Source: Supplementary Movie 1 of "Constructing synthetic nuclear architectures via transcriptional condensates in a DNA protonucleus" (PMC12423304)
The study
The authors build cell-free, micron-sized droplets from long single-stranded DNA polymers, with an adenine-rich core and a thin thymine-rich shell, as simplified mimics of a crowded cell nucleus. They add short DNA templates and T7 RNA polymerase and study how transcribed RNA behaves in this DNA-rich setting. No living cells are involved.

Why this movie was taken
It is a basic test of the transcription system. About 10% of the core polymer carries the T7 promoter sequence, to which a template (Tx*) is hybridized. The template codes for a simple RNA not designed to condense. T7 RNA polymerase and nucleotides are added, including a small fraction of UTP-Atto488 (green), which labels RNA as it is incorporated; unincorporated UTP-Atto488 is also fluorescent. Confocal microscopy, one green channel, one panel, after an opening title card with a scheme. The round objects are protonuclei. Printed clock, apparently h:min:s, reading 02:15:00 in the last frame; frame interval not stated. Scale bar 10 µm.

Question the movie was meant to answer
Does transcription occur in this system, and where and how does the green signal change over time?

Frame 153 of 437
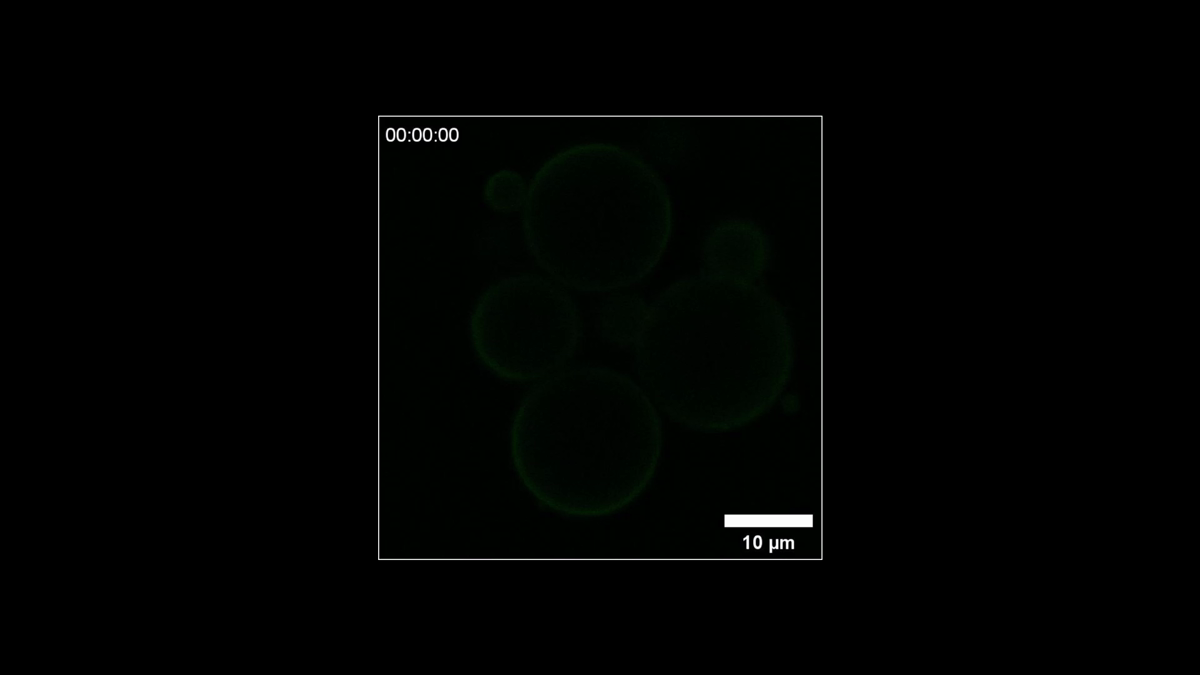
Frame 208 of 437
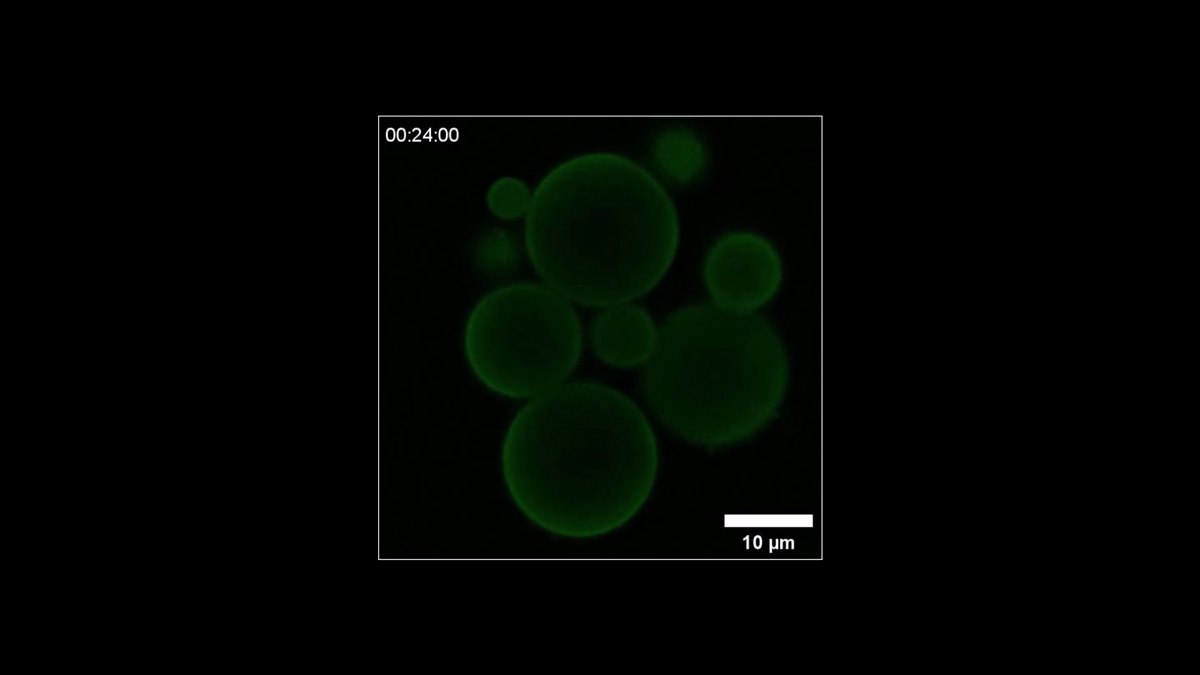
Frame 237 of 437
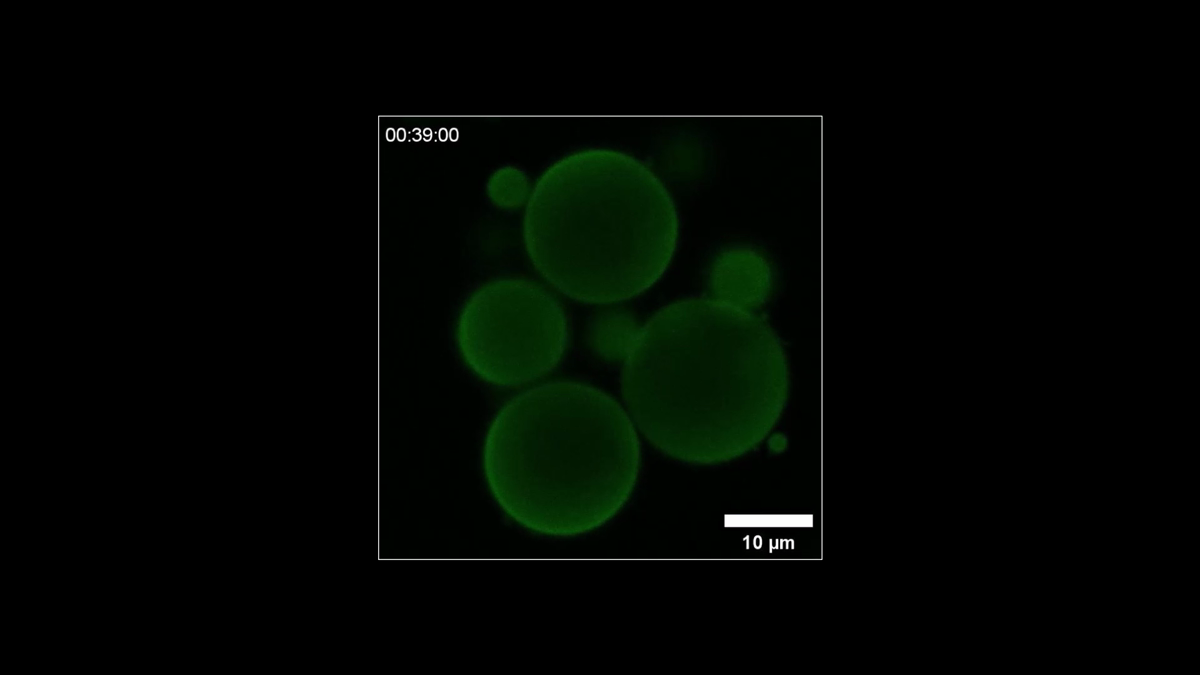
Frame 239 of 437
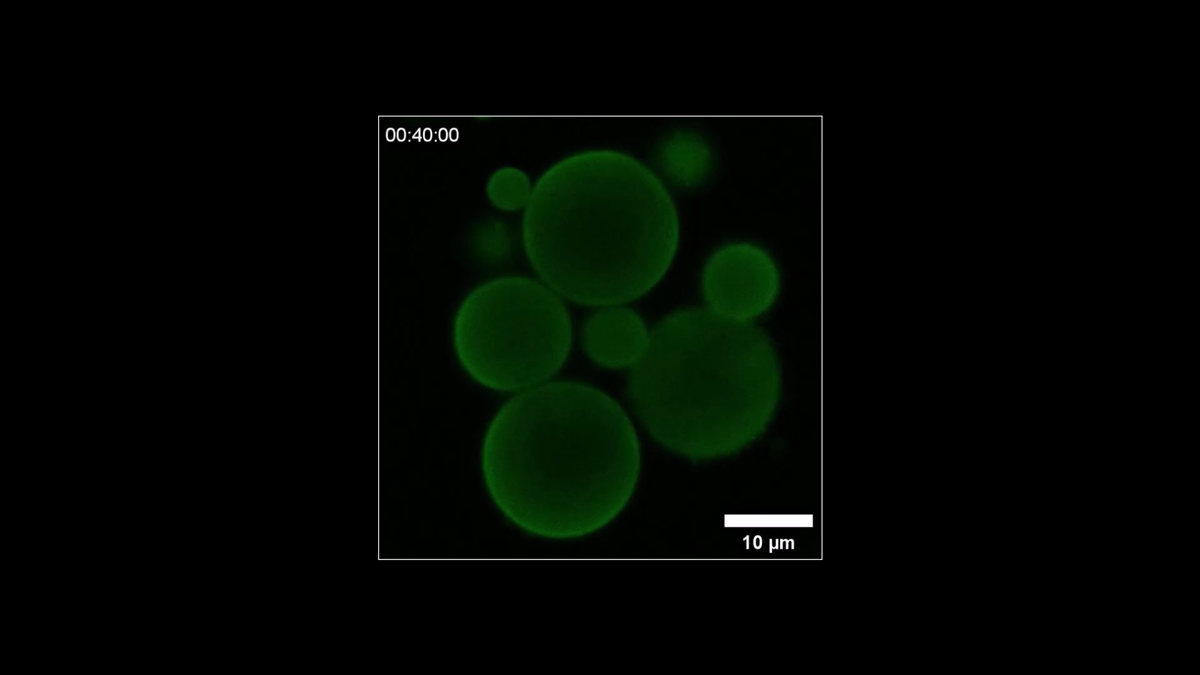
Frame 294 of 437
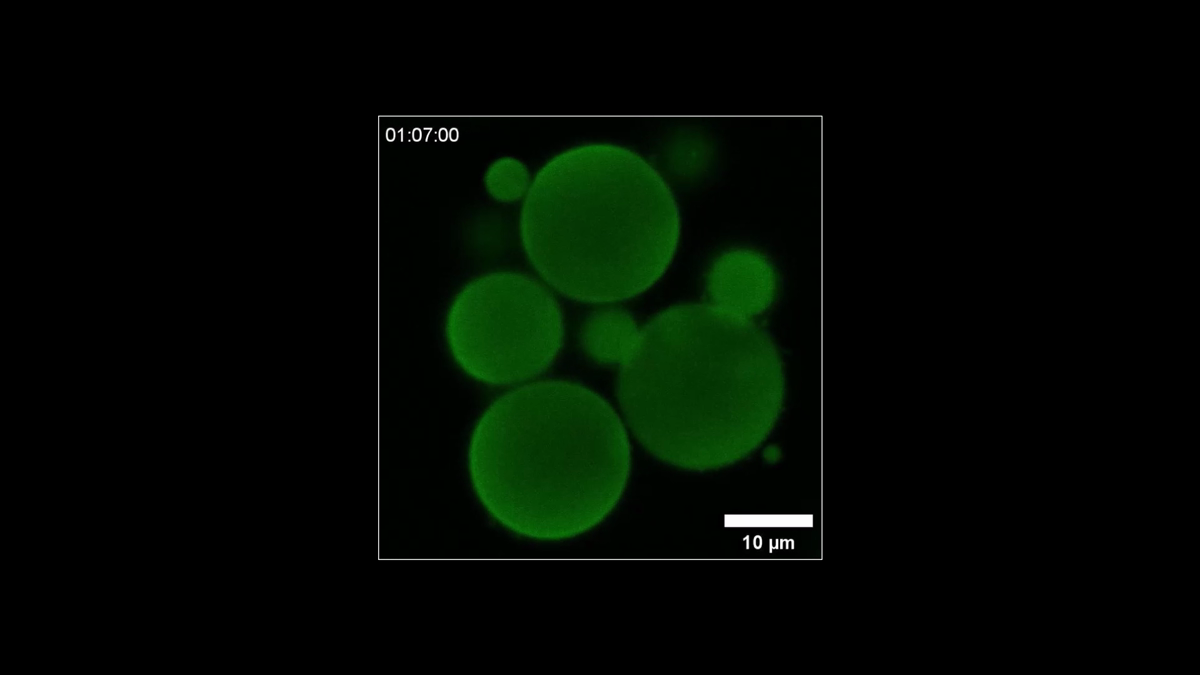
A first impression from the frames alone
Protonuclei swell slowly and similarly while transcription proceeds. Seen: the two large droplets widen by roughly a tenth, and spacing grows by a similar amount, smoothly across focal shifts. Expansion is already detectable by 24 minutes, when the large cores are still dim. Inference: if isotropic, volume rises by about 40%. Established: DNA condensed with magnesium is sensitive to its ionic surroundings, and transcription releases pyrophosphate, which binds magnesium. Swelling could come from RNA and its counterions, from magnesium loss loosening the DNA, or from buffer or temperature equilibration unrelated to transcription. Its early onset means RNA filling the core is not obviously the only driver.

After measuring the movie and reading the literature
DNA droplets swell as they make RNA
In one movie of one cluster, artificial DNA droplets grow by about 12 to 14 percent in linear size over 135 minutes while RNA builds up inside them, a slow swelling that the same paper already plots and explains for a sister experiment; no control without enzyme shows that making RNA is the cause.

No movie or figure I could open lacks enzyme, template or NTPs over time, so the cause of this swelling is untested. What is seen is the expansion, in one cluster in one movie.

Both large droplets that stay near focus (2 of 2) gain 11.5-12.3% in radius, about 40% in volume if they remain spheres; a second edge definition gives 10.6-13.0%. The spacing is stronger evidence, because a sphere's centre does not move sideways when focus drifts. All 6 distances among the four large droplets grow 13-14% from start to end, and all 21 distances among seven droplets grow from frame 208 to the end. Radii are less clean than the reader said: about half their change lies in a few jumps, several at focus shifts, and two other large droplets could not be sized at all. A slow change of image scale would look the same, and without a fixed landmark none of my tests excludes it; it is unlikely on a confocal time-lapse.

The reader argued that swelling while cores are dark counts against RNA. That step is weak, since RNA appears first at the rim and the whole-droplet signal triples by 20 minutes. But a quantitative version survives: at 20 minutes 17% of the volume gain has occurred against 9% of the RNA signal, and the lead persists to an hour. Expansion also slows while RNA keeps rising. RNA charge may be the main driver, yet volume does not simply follow RNA amount.

Pyrophosphate is an unlikely cause, because the protocol already includes pyrophosphatase. A stronger magnesium rival is the setup: droplets made at 50 mM magnesium are diluted into low-magnesium buffer and 8 mM total NTPs are added last, which could loosen the DNA without any transcription.

The source paper already has the phenomenon. For KL1 it describes a slow, continuous increase in protonucleus dimensions, attributes it to shell relaxation under the charge of produced and condensing RNA, and plots it (N = 3). Fig. 2b shows this same cluster larger at 135 minutes without comment. Movie 3 shows a droplet enlarging when a complementary strand is added, a different trigger.

What is left as new is small: the RNA here is not designed to condense, and growth looks faster than the published curve, though NTP supply and template differ. The deciding test is the same time-lapse with a labelled shell and z-stacks, with NTPs but no polymerase.

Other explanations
1) Fall in free magnesium when NTPs are added, or buffer/temperature re-equilibration, with slow relaxation and no need for transcription: about 38% as main driver. For: PN made at 50 mM Mg, stored at 4 C, diluted into buffer with 6 mM MgCl2, NTPs last at 2 mM each, 8 mM in total, in the Methods protocol; NTPs bind magnesium (established); early lead and deceleration. Against: still growing at 135 min; Mg for this movie is not stated. Untested. 2) Magnesium removal by transcription pyrophosphate (reader's idea): about 3%. The protocol already includes pyrophosphatase, and reporter RNA in the analogous assay is under about 100 nM in this window (Fig. 2c), though RNA held in droplets may be under-counted. 3) Focus or brightness artefact as the whole effect: about 2%. Focus distorts radii, but 21 of 21 centre distances grow. 4) Image zoom or scaled registration: about 5%. My tests do not exclude it: the uniform dilation (deviations within 3.3 px) is what either zoom or a uniformly swelling packed raft gives, there is no fixed landmark, and noise grain was uninformative. Against it only: confocal time-lapses normally keep a fixed zoom (established practice), and Fig. 3e independently reports growth. The 12-degree rotation shows the raft moves, not that zoom is absent. 5) Flattening under gravity: about 2%, untestable without z-stacks.

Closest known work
PMC12423304 (source, opened): nearest. Same droplet type, same slow swelling during transcription, same charge explanation, for condensing KL1 RNA with limited NTPs at 30 mM Mg. What is left: growth with a non-condensing RNA, about 12% in 2.25 h (2 of 2 measurable droplets) against roughly 10% in 12 h. PMC9270428 (opened, keyword passages): all-DNA protocells; its introduction cites metabolic growth of protocells when a product binds shell DNA; different trigger, no transcription. PMC13721794 (opened, keyword passages): transcription in polyadenine/cyanuric acid condensates; retrieved passages describe reconfiguration, not swelling. PMC6318656 (abstract only, not opened): DNA-hybrid hydrogels swelling on strand recognition.

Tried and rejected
Left and right droplet radii: focus-dominated. Frame-by-frame small-droplet tracking: failed, stuck, replaced by end-point fits. Zoom tests by noise grain, contact gaps and dilation uniformity: none separates zoom from swelling of a packed cluster; the L-B fitted circles even overlap by 4 px at the end, showing radii and spacing are not perfectly consistent. Movie 2 as a repeat: not a time course. Nine literature searches gave no closer paper than the source; the count includes the source itself being returned in a check.

